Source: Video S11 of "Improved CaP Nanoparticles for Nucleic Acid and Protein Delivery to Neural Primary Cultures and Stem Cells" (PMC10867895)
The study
The authors describe a two-step way of making calcium phosphate nanoparticles ("teleofection") and use it to deliver DNA, RNA and proteins into cultured rodent cortical neurons, neural stem cells and cell lines.

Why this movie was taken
It is one of three examples (this is "type 2") of a contact region between two different neurons, under normal culture conditions with no drug or knockdown mentioned. The culture was transfected twice in series, so that different neurons carry different fluorescent proteins: the dendritic spine side is green (GFP) and the axon is red (mCherry). In the paper's example of this scheme, GFP was given on day 10 in vitro and mCherry on day 11. Live confocal z-stacks (63x oil) were taken at day 25 or 65, which one is not stated here; the methods give 2 min between images for 10 h, but this file has 220 frames, so the exact span is unsure. Original pixel size is 0.066 µm; no scale bar or clock is visible. Single panel, small cropped field. The species (rat or mouse) is not stated for this movie.

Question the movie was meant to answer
What do the green dendritic spine and the red axon do relative to each other over time, in shape, position and contact?

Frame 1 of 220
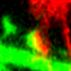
Two neurons meet here, each filled with a different cytosolic protein, so GFP outlines the receiving dendrite and mCherry the partner's axon. Excitatory axons typically form boutons on dendritic spines, where actin shapes the head and adhesion proteins hold it across a cleft of about 20 nm. In other cultures, spine heads keep changing shape over seconds to minutes even after synapses mature, while boutons swell, shrink or shift along the axon. The movie asks whether spine and axon move together, slide past each other or separate.

At the start, the spine and axon are already closely apposed. A thick GFP-filled dendritic shaft bears a short spine whose head lies lengthwise against an mCherry-filled axonal segment, with the two signals overlapping along that flank. The segment thickens toward the shaft, possibly a bouton. The overlap shows proximity within the optical resolution; without synaptic markers, it cannot establish a working synapse. The axonal segment also reaches the shaft, where it may touch or merely cross at another depth. A neighbouring GFP protrusion has no labelled partner, though unlabelled axons could contact it. A second mCherry process with a small varicosity approaches the same dendrite, near faint GFP-filled protrusions, and a larger mCherry-filled mass lies farther from the shaft.

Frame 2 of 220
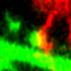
The axon's link to the larger mCherry mass brightens sharply between these two frames while the contact with the spine holds. A bright mCherry-filled process now runs from the mass to the segment beside the spine, where only a faint strand lay before. This suggests that segment and mass belong to one axon. The earlier strand makes new growth unlikely; a brief load of cytoplasm passing through, a sideways swing or a z-shift into focus would all look like this, and one interval cannot say whether the change will last. The mass seems to extend less toward the dendrite, but mostly because the whole field has shifted, so this is weak evidence for a change in the mass itself.

The spine head keeps its shape and its long overlap with the axon. Spine, axon and dendrite share a small displacement, probably culture or stage drift, so nothing here shows the partners sliding apart. Adhesion across the contact could explain this, but is untested. The neighbouring GFP protrusion is more changeable: its outer arm has thinned to a faint filament beside a notched, compact head, as expected of actin-driven motility.

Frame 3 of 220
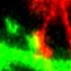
The axon keeps its hold on the spine while mCherry-filled cytoplasm shifts along it. The link toward the larger mass fades to a thin, beaded strand, whereas the segment beside the spine broadens and ends in a fuller swelling next to the dendritic shaft. Cytoplasm may have moved into this probable bouton, or the axon may have tilted in depth. The link brightened and dimmed again within two frames, so a focus change or a brief volume fluctuation explains it better than lasting remodelling.

The spine head changes from an oval to a wedge, its free outer corner drawn out while the axon-facing flank stays straight and overlapped. Actin probably reshapes the unattached side more easily than the adhering one, though one interval cannot prove this. Spine and axon lean together, with no gap opening. The neighbouring protrusion now has two distinct arms in a V, its outer arm refilled with GFP, so that arm had not been lost.

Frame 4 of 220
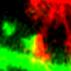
The spine now deforms together with its partner instead of letting go. After allowing for a drift shared by the dendrite and both protrusions, the spine head has fanned out into a broader wedge: its free corner stays drawn out while its outer axon-facing edge has shifted with the axon, whose segment now stands more upright. The overlap remains along most of that flank, somewhat narrower near the top. Adhesion could transmit the axon's tilt to the spine, with actin spreading the head, though a rotation in depth would look similar. Because the attached flank also changed, my suggestion that only the free side reshapes easily is weakened.

The axonal swelling beside the shaft is smaller while the segment above it is fuller, so cytoplasm may have shifted back along it. More of the mCherry mass comes into view, mainly because the shared drift carries it toward the dendrite; its own change is slight, and its link stays dim. In the neighbouring protrusion, the V has largely filled into a compact head, showing that its arms are transient.

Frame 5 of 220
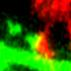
The spine and axon stay attached while the spine reshapes around the contact. Dendrite, spine, neighbouring protrusion and axon all shift together, so most of the displacement is shared drift. Beyond that, the spine head's drawn-out free corner shortens into a blunt, fuller lobe, consistent with actin there disassembling or contracting and cytoplasm refilling the head, though focus could contribute.

The overlap with mCherry, narrower near the tip a frame ago, now runs at an even width along the slanted flank from tip to neck, looking weaker at the neck only because the spine holds less GFP there. The axonal segment tapers at its tip and is broad in its middle, with its foot still at the dendritic shaft. The partners have probably pivoted slightly around a persistent attachment; a tilt in depth could look the same. No gap opens. The axon's link to the larger mass stays thin and dim.

The neighbouring protrusion reopens its notch, with a slender outer arm beside a bulky inner lobe, so its arms form and merge repeatedly, probably through actin turnover.

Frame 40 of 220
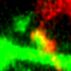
The spine and axon stay attached over these 35 frames, and the axon comes to cover more of the spine. From about frame 16, mCherry spreads across the head, and the GFP-only share of the spine falls from a little over half to about 40% around frames 21–30. The head loses its broad wedge and becomes slender, leaning along the axon. Actin has probably withdrawn the free lobe while adhesion kept the axon-facing flank in place, though a turn in depth could also narrow the head and widen the overlap.

The axon has reached over the head's tip in many of these frames. At frame 40 this is most extreme, with a small mCherry-containing spot on the formerly free side. The axon may be starting to cap or wrap the spine, but the spot is clear only in this frame, and overlap in depth could mimic capping.

The axon also emerges beyond the dendritic shaft. Its streak across the shaft was already present at the start, and the shared drift has now brought the far side into view, so what I called its foot is a passing segment rather than an ending. The neighbouring protrusion's head is spread out and dimmer in this frame, so it too remains motile without a labelled partner.

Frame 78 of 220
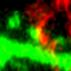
The contact persists, but the axon no longer caps the spine. mCherry drew back from the head's tip by about frame 50, leaving a compact, rounded lobe with GFP-only cytoplasm on its free side and a narrow band of overlap along the axon-facing flank. The wrapping suggested at frame 40 was therefore transient or a depth overlap. Actin has probably rebuilt the free lobe while adhesion kept that flank attached, though a turn in depth could contribute.

The axon carried a burst of mCherry through this stretch: at frames 59–60 a bright packet sat where the axon crosses and leaves the shaft, and at frame 62 the link to the larger mass brightened. A packet of cytoplasm or a mobile varicosity probably passed along the axon, but the frames are too far apart to follow its path. mCherry now gathers into two swellings, one beside the spine and another near the shaft, with a gap clear only in the latest few frames. A faint GFP protrusion reaches this lower swelling from the other side, a possible second contact on the same axon, without proof of a synapse.

Since about frame 60 the larger mass has put out a dim sheet that reaches toward the spine's tip. The partnerless neighbouring protrusion is more compact but keeps changing shape.

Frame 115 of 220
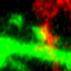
The axon divides its cytoplasm between two swellings and then rejoins them, while its contact with the spine holds. From about frame 81, and most clearly around 90–110, mCherry pinches between a swelling against the spine head and another near the shaft; only in the last few frames have they largely merged into one elongated segment. The lower swelling was therefore longer-lived than a flicker, but not permanent, as expected if cytoplasm shifts within the axon, although a tilt in depth could also create the pinch.

The spine stretches over the same period. Its head reaches a little farther from the dendrite near frames 95–104 and its neck GFP dims, from about four-fifths to two-thirds of the head's brightness, consistent with a neck thinned by elongation. The axon-facing flank still never leaves the mCherry-filled segment, which fits adhesion holding that side. A small mCherry side lobe comes and goes opposite the spine, near the faint GFP protrusion, leaving a second contact possible but unproven.

mCherry overlap on the shaft near the spine's base is again more evident, after weakening since the opening frames, where it was strongest. The axon may have a thin side process there, although a strand crossing at a different depth could look the same. The main axon still emerges beyond the shaft. The neighbouring protrusion remains motile, shifting from compact to hooked.

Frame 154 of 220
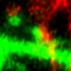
The neighbouring GFP protrusion, until now without a labelled partner, gains a possible one while the original spine keeps its axon. A dim, forked mCherry structure appears at the protrusion's outer tip within one frame interval, at frame 151, then stays through the latest few frames. It is probably a motile axonal tip or side branch exploring from out of view or another depth, since no link to the larger mass is visible. The protrusion's head is round as the structure arrives. Contact might have prompted this, but the head has become compact before, so coincidence is possible; touching alone does not show a synapse forming.

The spine stays slender, with its flank against the axonal swelling. It is a little shorter than before, and its neck has refilled with GFP since about frame 131, so the earlier dimming was reversible. The axon's mCherry has become concentrated where it crosses the dendritic shaft, probably as cytoplasm moves along it or that stretch changes depth. The overlap near the spine's base has weakened again, so the possible side process there comes and goes, or different depths overlap.

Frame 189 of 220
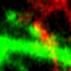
The spine keeps its axonal partner, while the forked mCherry structure proves to be a mobile visitor to the neighbouring protrusion. It has stayed for nearly 40 frames: it first overlapped the outer part of the protrusion's head, especially around frames 161–175, then over the latest few frames swung from the outer tip to the side facing the original spine. This fits an actin-driven axonal branch or tip probing without a fixed attachment, and weakens the idea that it had begun a stable contact. The head beside it keeps changing form, with no consistent response.

The spine head remains pressed along the axon, but GFP in its neck is dimmer over the latest several frames, as it was between about frames 80 and 125. The neck has probably thinned again, or has tilted partly out of focus; the head's continued presence and the earlier recovery argue against detachment.

The axon's mCherry concentration over the dendritic shaft has dispersed, so it was temporary. mCherry instead overlaps the faint GFP protrusion opposite the spine in each recent frame, strengthening the case for a second apposition, though not for a synapse.

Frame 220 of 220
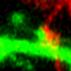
The spine and axon end the movie still attached, so the contact has outlasted repeated remodelling on both sides. The spine head is shorter, fuller and closer to the shaft, with its neck GFP recovered, so the dimming at frame 189 was reversible. Its free side still changes, drawing out a small point in the last frame, while mCherry overlap stays in a narrow band along the axon-facing flank. Adhesion probably anchors that side. In hippocampal cultures, many labelled bouton–spine contacts also last 15 hours or more (PMC3197663).

The axon's link to the larger mass is now a defined strand in each recent frame, supporting one continuous axon, and the mass's dim sheet has withdrawn. Opposite the spine, the axon's side lobe is richer in mCherry and changes shape from frame to frame. Overlap at the spine's base is also present again after its low near frame 154, suggesting a recurring side process or depth crossing.

The forked mCherry visitor swung back to the protrusion's outer tip by about frame 197, moved beyond it and was last clear near frame 211, about 60 frames after it arrived. This fits exploration without lasting adhesion, though it may simply have left the plane or the field. The neighbouring protrusion is dimmer than at the start, but it has faded gradually through the movie, so this is no sign of a response. Whether the persistent contact is a working synapse remains untested.

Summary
GFP fills a dendrite and its spine, while mCherry fills another neuron's axon, so the movie shows how two cells' processes move around a shared contact. They are already apposed at frame 1 and still apposed at frame 220, about 7.3 h later if the interval is 2 min, which is unconfirmed. The spine head goes from oval to fanned wedge (frame 4), then slender (40), rounded (78), stretched with a dimmer neck (around 95–104), slender (154) and short and full (220). Neck GFP dims around frames 78–125 and again near 189, recovering both times. Actin turnover probably drives the shape changes, while adhesion probably holds the axon-facing flank. The axon crosses the shaft and emerges beyond it. Its mCherry shifts repeatedly: a bright packet appears beyond the spine at frames 59–60, and two swellings are most distinct around frames 90–110 before largely merging by 115. A forked mCherry process arrives at the neighbouring protrusion at frame 151, moves around its head and is last clear near 211. The field shifts quickly over the first 15 frames, then drifts slowly with a regular jitter every three to four frames. Another example movie of the study shows closely matching motion, so much of the raw movement is stage or sample drift.

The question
The spine and axon stay together while both keep changing shape. After drift correction their signals touch or overlap in every frame, with no gap and no clear net sliding. mCherry spreads over more of the head from about frame 16 to 45, reaching its far side at frame 40, then returns to a narrow band. The movie answers partly: persistent close apposition with ongoing remodelling is clear. Similar lasting bouton–spine contacts are known from hippocampal cultures (PMC3197663). Overlap within optical resolution cannot prove membrane contact or a working synapse, and rotation in depth can mimic shape change.

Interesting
1. Over the whole movie the spine's free edge withdraws toward the axon more than its axon-facing edge moves, yet from frame to frame both edges shift by similar amounts. Adhesion may anchor the attached flank over hours without stopping its fast movement. Confidence is low to moderate, because fading GFP and residual drift affect both edges. 3D edge tracking with an actin reporter, before and after disrupting adhesion proteins, would test this.

2. mCherry lies over the spine tip in many frames between about 16 and 45, most completely at frame 40, but no longer by 50. The axon may cap the head for a time, or the two may overlap in depth. Confidence is low. Super-resolution imaging with membrane labels, or correlative electron microscopy, could separate these.

3. The axon develops a side lobe opposite the spine, repeatedly overlapping a faint GFP protrusion by frame 189, while the forked visitor elsewhere leaves after about 60 frames. Axons may sample several protrusions of one dendrite but keep few. Confidence is moderate for apposition and low for selection. Presynaptic and postsynaptic markers with calcium or glutamate imaging would show which contacts work, and following many visits would show whether retention is selective.

